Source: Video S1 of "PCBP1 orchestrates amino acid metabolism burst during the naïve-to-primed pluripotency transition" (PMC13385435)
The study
The authors convert naive mouse embryonic stem cells (E14 Tg2a line) in culture into epiblast-like cells (about Day 2) and then epiblast stem cells, a model of the naive-to-primed pluripotency transition around implantation, and test what PCBP1 does in it.

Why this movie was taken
To follow the same transition continuously in both genotypes. Left panel, Scr: control cells. Right panel, KO: cells with CRISPR/Cas9 knockout of Pcbp1. Cells were seeded at low density (100 cells per square cm) for 4 h in naive medium (2i-LIF-N2B27), then switched to EpiLC priming medium (with bFGF and activin A) and filmed on a CQ1 system. No fluorescent marker is described; the frames look like greyscale transmitted light with uneven background shading. Each panel has its own clock, apparently days, hours, minutes, seconds; in the last frame the left reads about 4 d 15.5 h and the right about 6 d. Scale bar 500 µm.

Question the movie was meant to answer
How do cell number, survival and colony appearance change over time in control and Pcbp1-knockout cells under priming conditions?

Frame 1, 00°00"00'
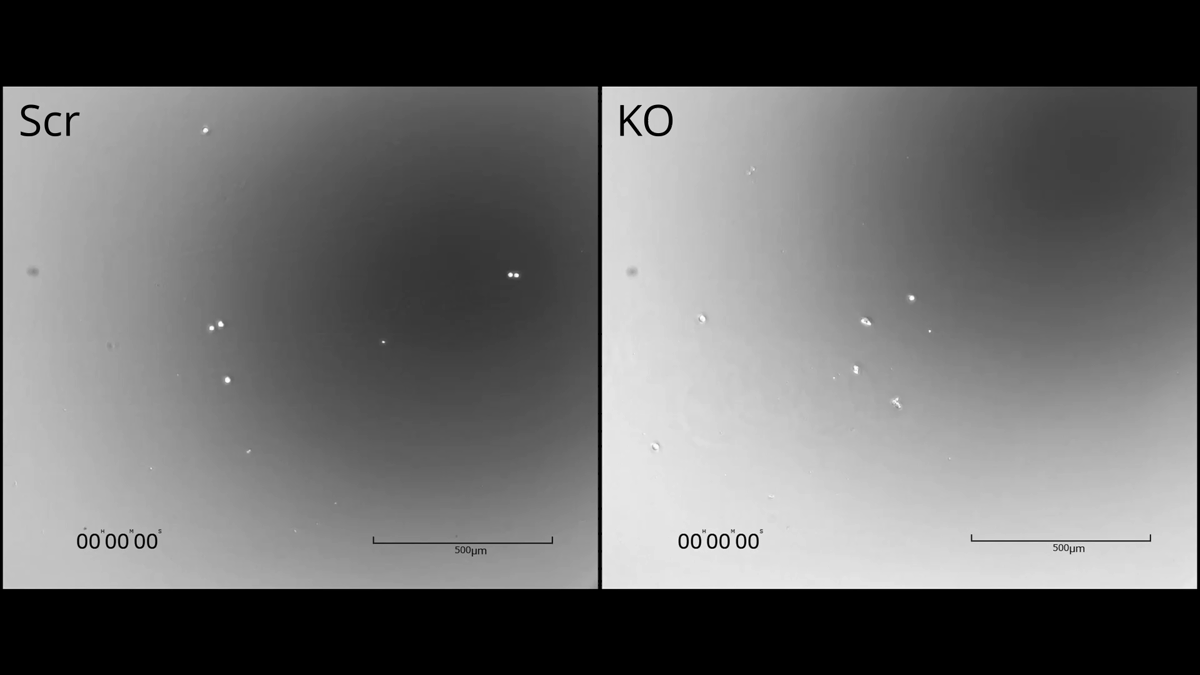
Mouse embryonic stem cells held naive by 2i-LIF have just been moved toward the state of the post-implantation epiblast. Normally, removing 2i lifts the block on MEK-ERK signalling. bFGF then drives ERK and activin drives SMAD2/3, so over about two days cells shut down the naive gene network, change their adhesion and metabolism, and flatten into looser epithelial-like colonies. PCBP1 binds C-rich RNA and, in other systems, influences splicing, mRNA stability and translation, and also delivers iron. Removing it asks whether cells can survive and expand through this switch. Sparse seeding makes the test demanding, because each founder must attach, live and divide with few neighbours.

At time zero both genotypes are only founders, roughly half a dozen cells or doublets per field, with no colonies. Control cells are mostly round and refractile, as expected of weakly spread cells hours after plating; the touching pair in the close-up could be recent daughters or cells that settled together. Several knockout cells look more irregular, one of them forked, suggesting that they have begun to spread. One frame cannot tie that to genotype, since attachment timing or focus could also explain it. The smaller specks are probably debris, so starting numbers are approximate but broadly similar.

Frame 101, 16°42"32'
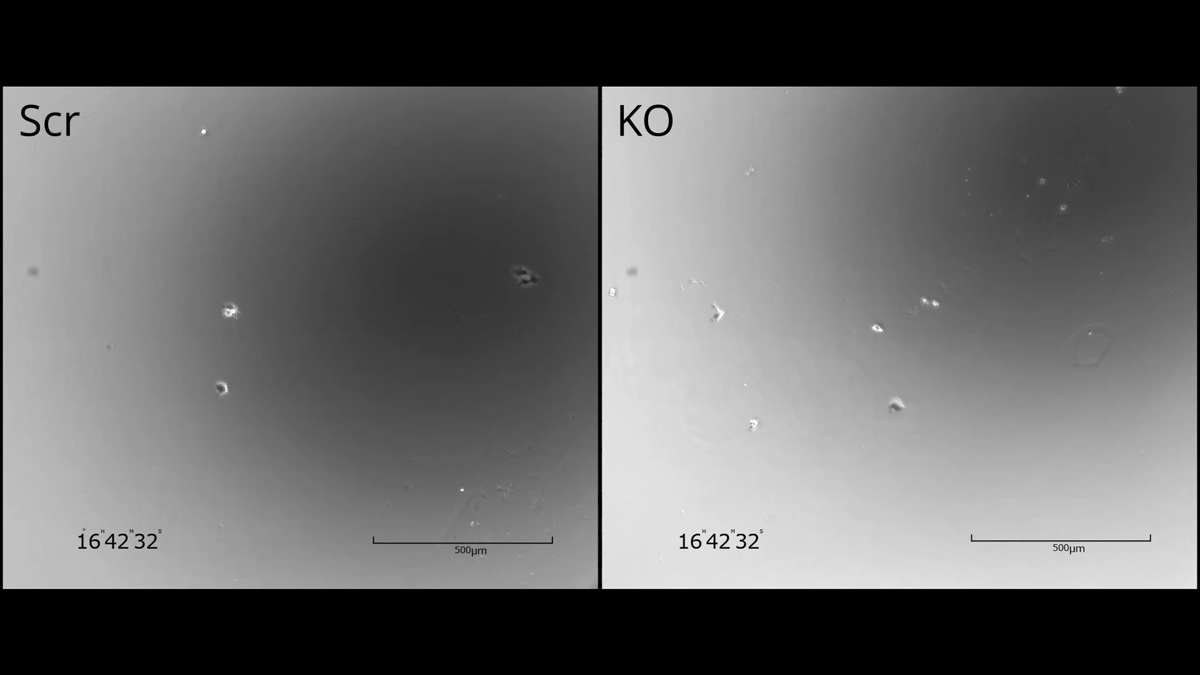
Over the first 16.7 h, control cells attach, flatten and begin building cohesive founder colonies, while knockout cells stay mostly dispersed. Two control doublets merge and spread into low-contrast patches by about 5 to 8 h, and the single founder spreads by about 11 to 13 h, probably as integrin adhesion and actin remodelling take hold. In the right-hand patch, one cell rounds up at about 11 h and three bright bodies lie there at 12 h, followed by a larger patch with about four lobes; rounding for division, with daughters staying together, explains this best. The left-hand doublet ends as a small cluster. The uppermost control cell stays round and fixed in place, so it may be dead.

Several knockout cells are alive and anchored: they extend, fork and change shape. One bright cell elongates at about 9 h and is then two bodies, a probable division, but both stay rounded. A body that settles at the lower left at about 4 h becomes two by 9 h and ends as one compact body. A compact angular body glides some 400 µm past these cells without ever spreading, so it is probably loose. No lasting multicellular colony forms. Weaker cohesion, slower proliferation or loss of daughters could each explain this. With so few founders, chance could too, and 16.7 h is still early in priming.

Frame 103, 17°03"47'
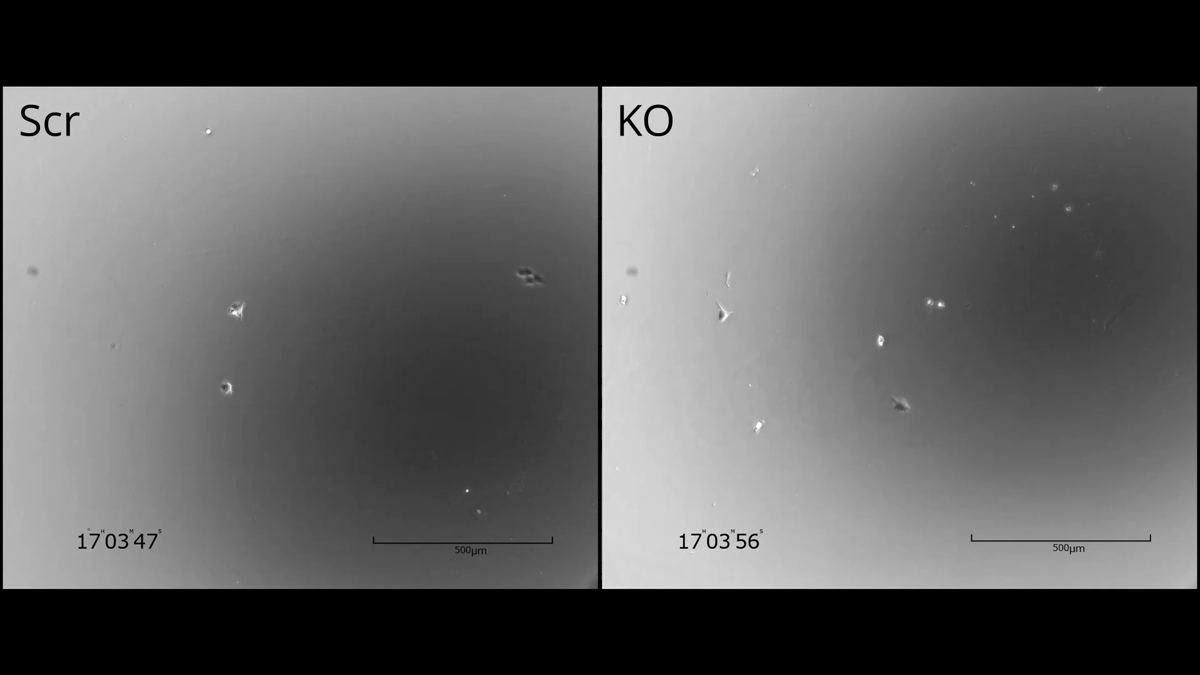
Over these 21 minutes cells mainly change shape, with no convincing gain or loss in either genotype. This is fast adhesion and cytoskeletal turnover, much quicker than a cell cycle or the priming programme. In the control, the flat right-hand group keeps its three or four cells in contact and rearranges only slightly, while the compact left-hand cluster pulls its short protrusions into a few pointed ones. Actin-driven spreading with contacts retained, probably through E-cadherin, would explain both.

Knockout cells can spread too: the largest one stays flat and thins a little, and the forked cell stays extended. The bright oval body moves about 35 µm and turns by roughly a right angle without rounding, and it had already begun to shift within the last hour, so it is more likely loose than preparing to divide. The bright pair remains two rounded bodies about 30 µm apart, neither joining nor spreading. PCBP1 loss therefore does not abolish spreading, but the knockout cells remain scattered. Both wells shift together by about 14 µm and the shading changes, so small common displacements here are not cell movement. The vanished faint ring lacks cell-like contrast and should not be counted as a lost cell.

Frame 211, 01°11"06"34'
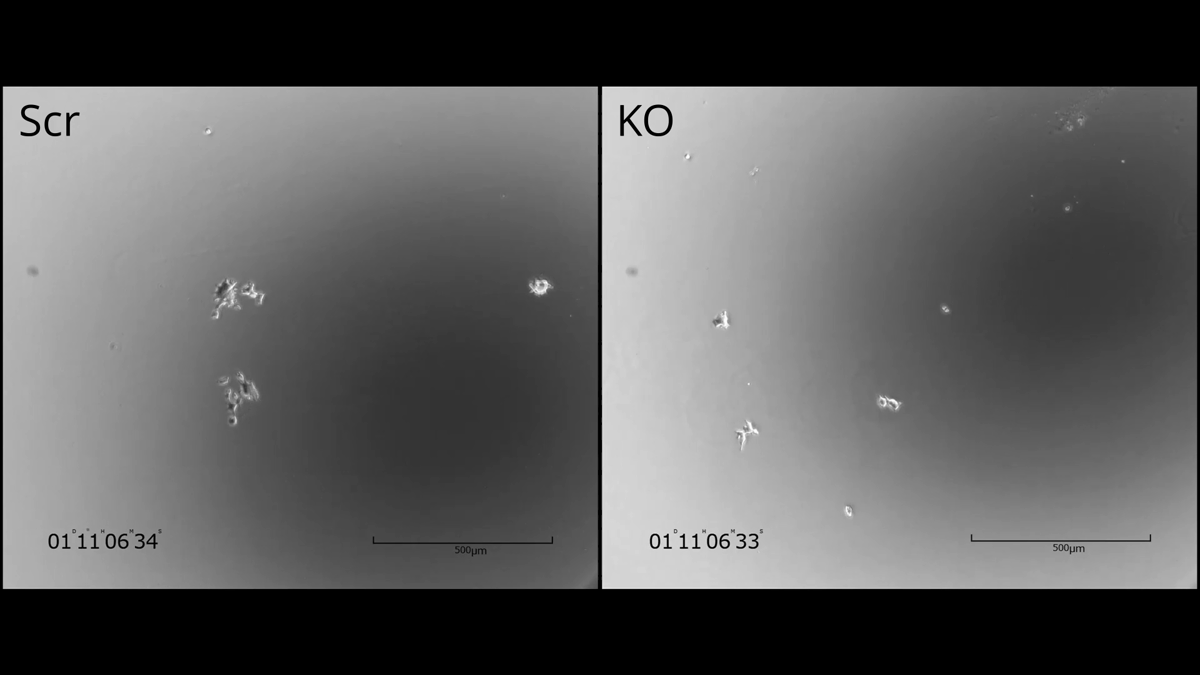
Control founders have now entered clonal expansion, while knockout cells survive and sometimes divide but build little biomass. Between about 23 and 35 h, two control founders grow from one or a few cells into ragged colonies over 100 µm across, and cell-covered area in the control field about doubles. Repeated division with daughters staying close explains this best, and their loose, protrusive edges fit cells leaving the tight naive state. The third control group rounds, spreads and finally compacts with little net growth, so control clones vary too.

The lower left knockout founder separates into two bodies around 23 h and ends as a small branched group. The formerly flattened knockout cell ends as a probable doublet, and the forked one remains small. The compact oval body shifts nearly 500 µm in uneven steps, turning repeatedly without spreading, so it is probably drifting. Another compact body that never spread leaves at the field edge by about 19 h, so it is not evidence of a lost attached cell. The bright pair comes together at about 29 h and dwindles to one small, dim body, suggesting death. Slower division and some loss therefore both probably limit the knockout, perhaps through disturbed RNA regulation or iron handling, which this movie cannot distinguish.

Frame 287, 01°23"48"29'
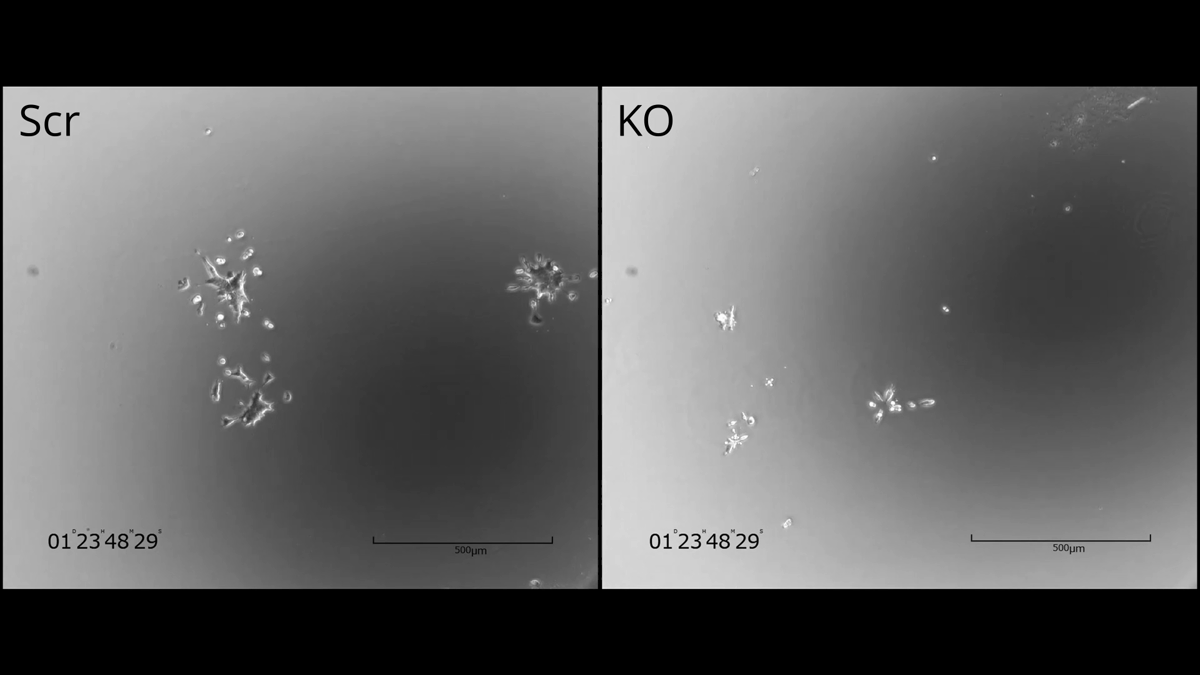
Near the expected EpiLC stage, the control clones keep growing and start to scatter. From about 38 h, rounded or short cells leave the two larger colonies, whose flattened cores persist, and the upper clone widens from about 150 to nearly 300 µm counting its satellites. The third clone repeats this later: it spreads after 41 h and sheds cells from its rim by 48 h. Control cell-covered area rises about 2.8-fold in these 13 h. Division plus outward migration fits, probably with ERK-driven motility and weaker E-cadherin contacts as naive identity is lost, although no marker confirms that state.

Knockout cells also divide and disperse. The central founder becomes a loose group of several cells, one of them elongated, and the left founders gain a few bodies, but covered area rises only about 1.6-fold. One cell that moved away from the lower group rounds by 41 h, then breaks into a stationary beaded cluster, suggesting apoptosis. Because controls scatter too, weak cohesion now explains the knockout deficit less well than slow division plus death. The displaced compact bodies never spread, so drift is likelier than migration.

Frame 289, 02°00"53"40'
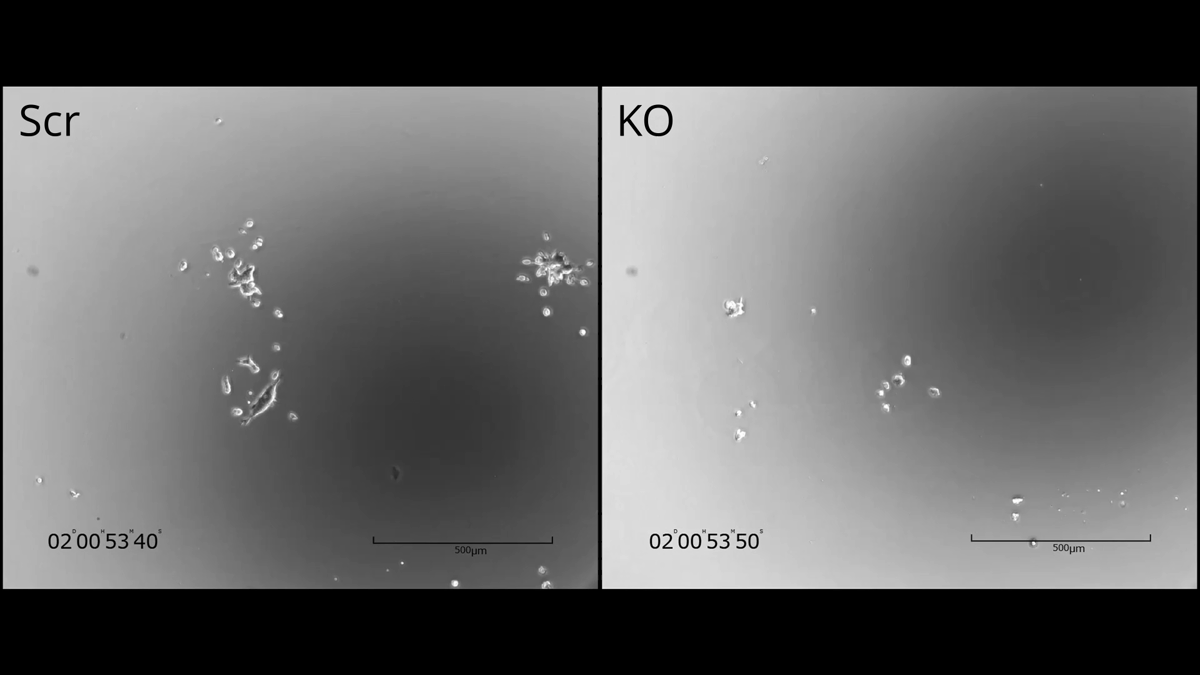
Both genotypes contract abruptly after what was probably a medium change near 48 h. Within about an hour, anchored cells in both wells shift together by roughly 30 to 40 µm, the shading changes and loose bodies are exchanged, as expected if the plate was handled. Cooling, flow or altered calcium and growth factor supply could make cells pull in their protrusions through actomyosin tension.

Control clones survive this well. The upper core draws in its long arms, but the lower core still has an elongated, spread mass and most satellites remain.

The knockout's central group loses its elongated cells and becomes about six separate, rounded bodies, perhaps two fewer than before, while the lower left group shrinks to small compact remnants. Weak adhesion or poor health could explain this, but rounding alone is not death. The beaded cluster and displaced compact bodies have gone, supporting loose or dead material, so their disappearance should not count as new death.

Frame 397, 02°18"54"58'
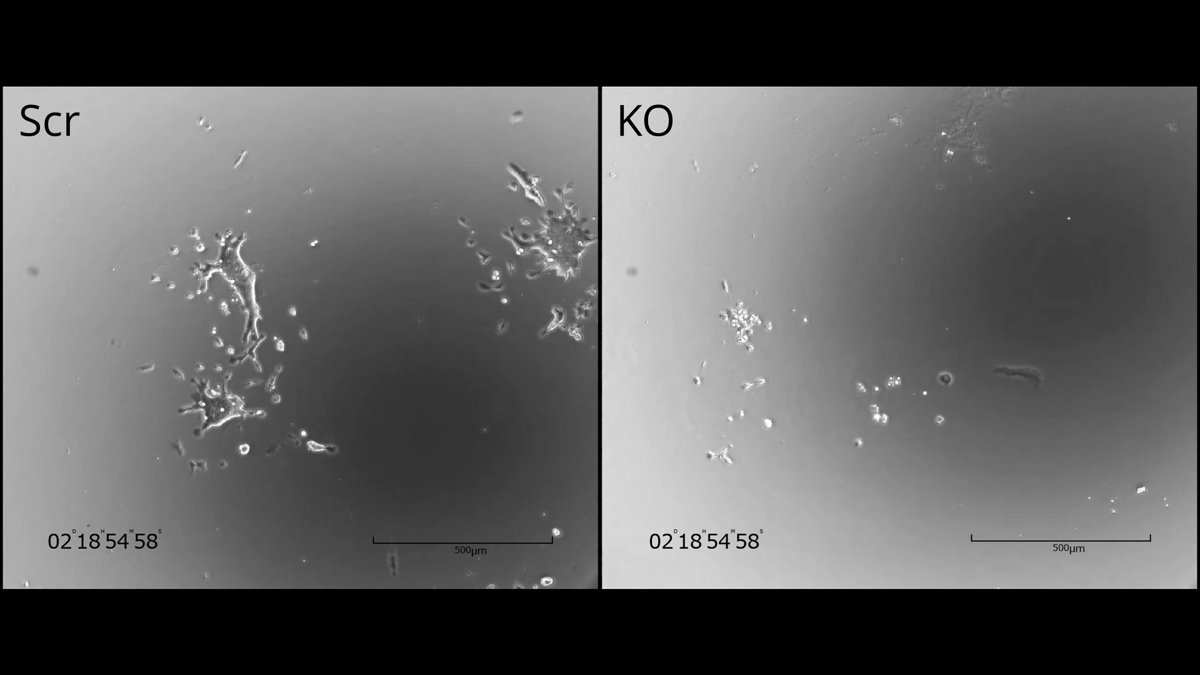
Control clones recover from the contraction within about 3 h and resume expansion, so it was a passing cytoskeletal response. By about 2 d 12 h the right-hand clone has a broad, flat core, later more than 250 µm across with its satellites. The upper-left clone draws out into a strand about 350 µm long, toward the lower clone and its scattered satellites. Division, renewed adhesion and outward migration together explain this, and control cell-covered area nearly triples over these 18 h.

Knockout cells recover unevenly. The upper-left founder re-spreads and grows to a ragged colony by 2 d 6 to 9 h, then between about 2 d 10 and 13 h its cells round into a cluster of bright, beaded bodies. Some of these are probably dying, but at least one cell leaves the cluster's lower edge after about 2 d 13 h and becomes a spindle some distance away, so contraction and weakened adhesion are part of it. The central group stays mostly rounded but grows from about 6 bodies to about 10 to 12, some of them after elongated cells become close pairs, as division would produce; a few are small enough to be fragments. The lower-left cells, which I called remnants, were alive: several re-spread and some end elongated. Knockout cells can therefore still divide and spread, but do not flatten into a sheet.

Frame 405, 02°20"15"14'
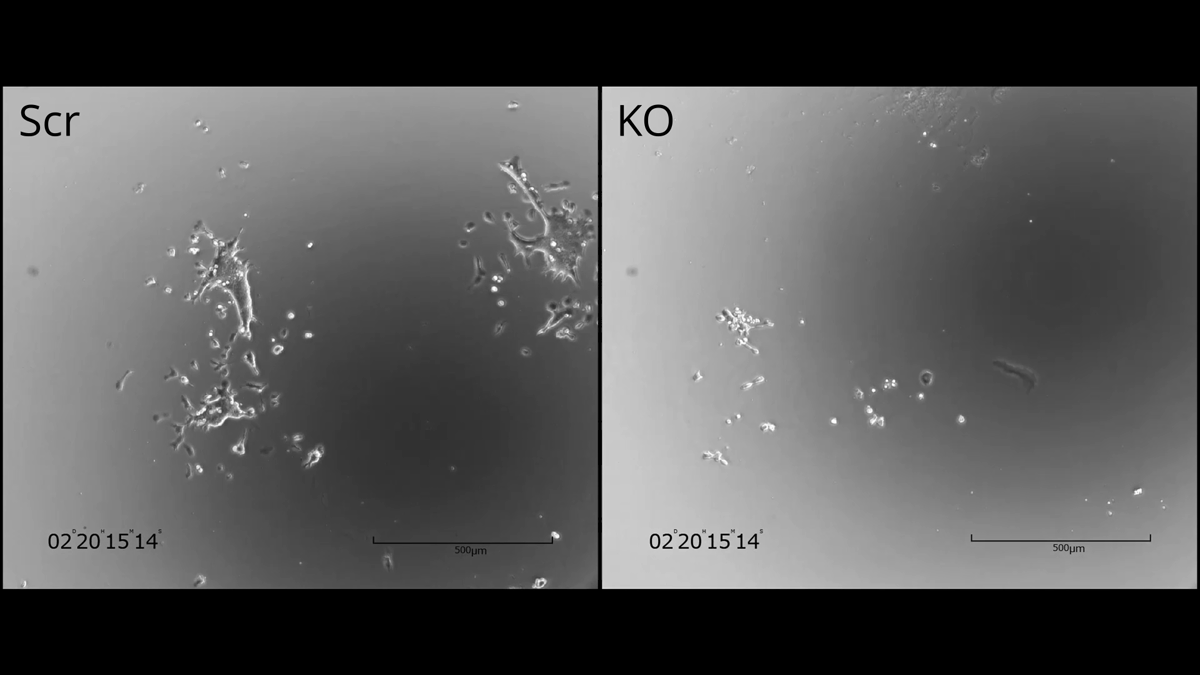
Control cells keep dividing at the margins of clones whose contacts are being remodelled. Beside the two left-hand clones, a spindle-shaped cell rounds up and then becomes two-lobed, while a nearby round cell becomes a bright pair that re-spreads as two smaller cells; both look like mitosis at the expected pace of under about an hour. The strand between these clones first keeps a forked lower end, then pulls back by roughly 100 µm as cells there separate, probably through actomyosin tension exceeding adhesion. The lower core becomes more ragged as cells scatter around it. At the right-hand clone, an elongated strip of cells that lay just apart from it joins the core within about 20 minutes and then serves as its long, thin arm, so contacts are both lost and formed.

Knockout cells show at most a small gain. A rounded body between the left and central groups swells and becomes two-lobed within about an hour, a probable division. Two central bodies move outward in opposite directions, by about 60 to 90 µm, arguing against uniform drift, although their identities are uncertain. The beaded upper-left group puts out short arms, so some of its cells survive and can still protrude.

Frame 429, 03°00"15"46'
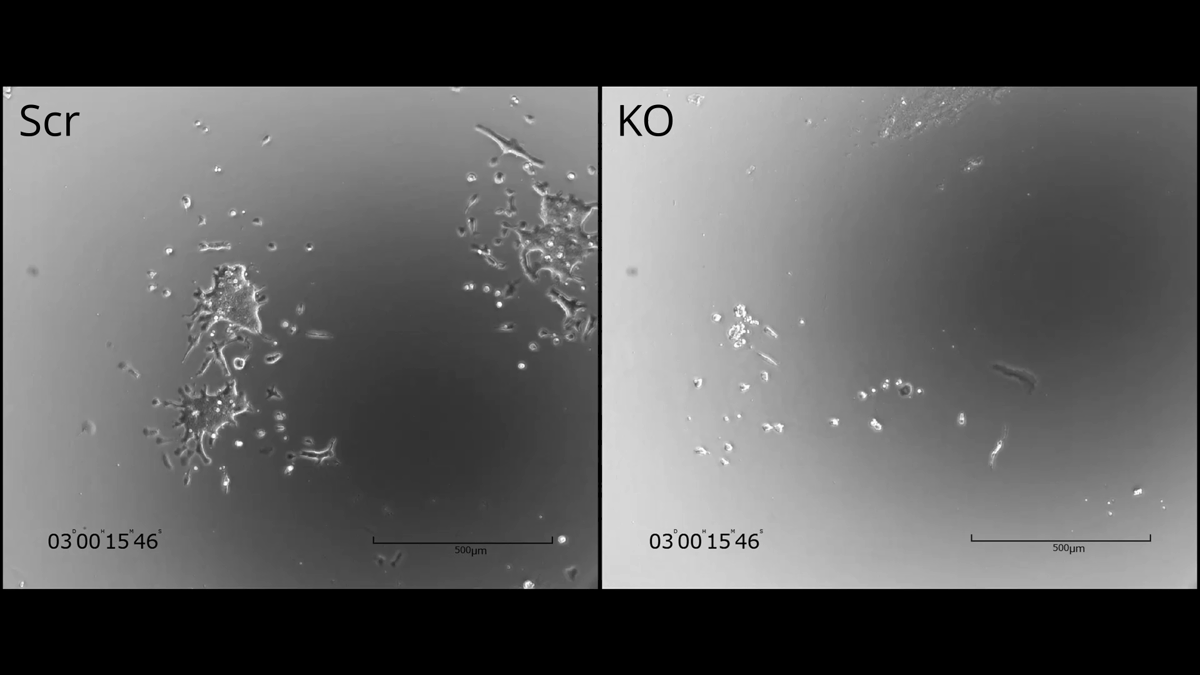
Control cells are now consolidating into flat, cohesive sheets while their edges keep shedding cells. Within the first 40 minutes to two hours the lower clone's ragged core becomes a thin sheet with spiky margins. The upper clone pulls its long tail into a broad, many-sided sheet about 200 µm across. Actin-driven spreading, with tension carried across retained cell contacts, would explain both, and suits the flattened epithelial look of primed cells, though no marker confirms that state. Elongated cells briefly bridge the clones around 2 d 22 h, then the bridge mostly breaks. The right-hand clone's long arm ends as a nearly separate spindle.

Knockout cells remain dynamic without building a sheet. The lowest founder's elongated body splits into small separate ones by about 2 d 22 h, by division or separation. The beaded group extends arms that partly retract, while spindle cells lie beside it. The central cells stay mostly rounded. The new elongated object moves roughly 400 µm in 40 minutes, too fast for crawling, so it is drifting material, not a recruited cell.

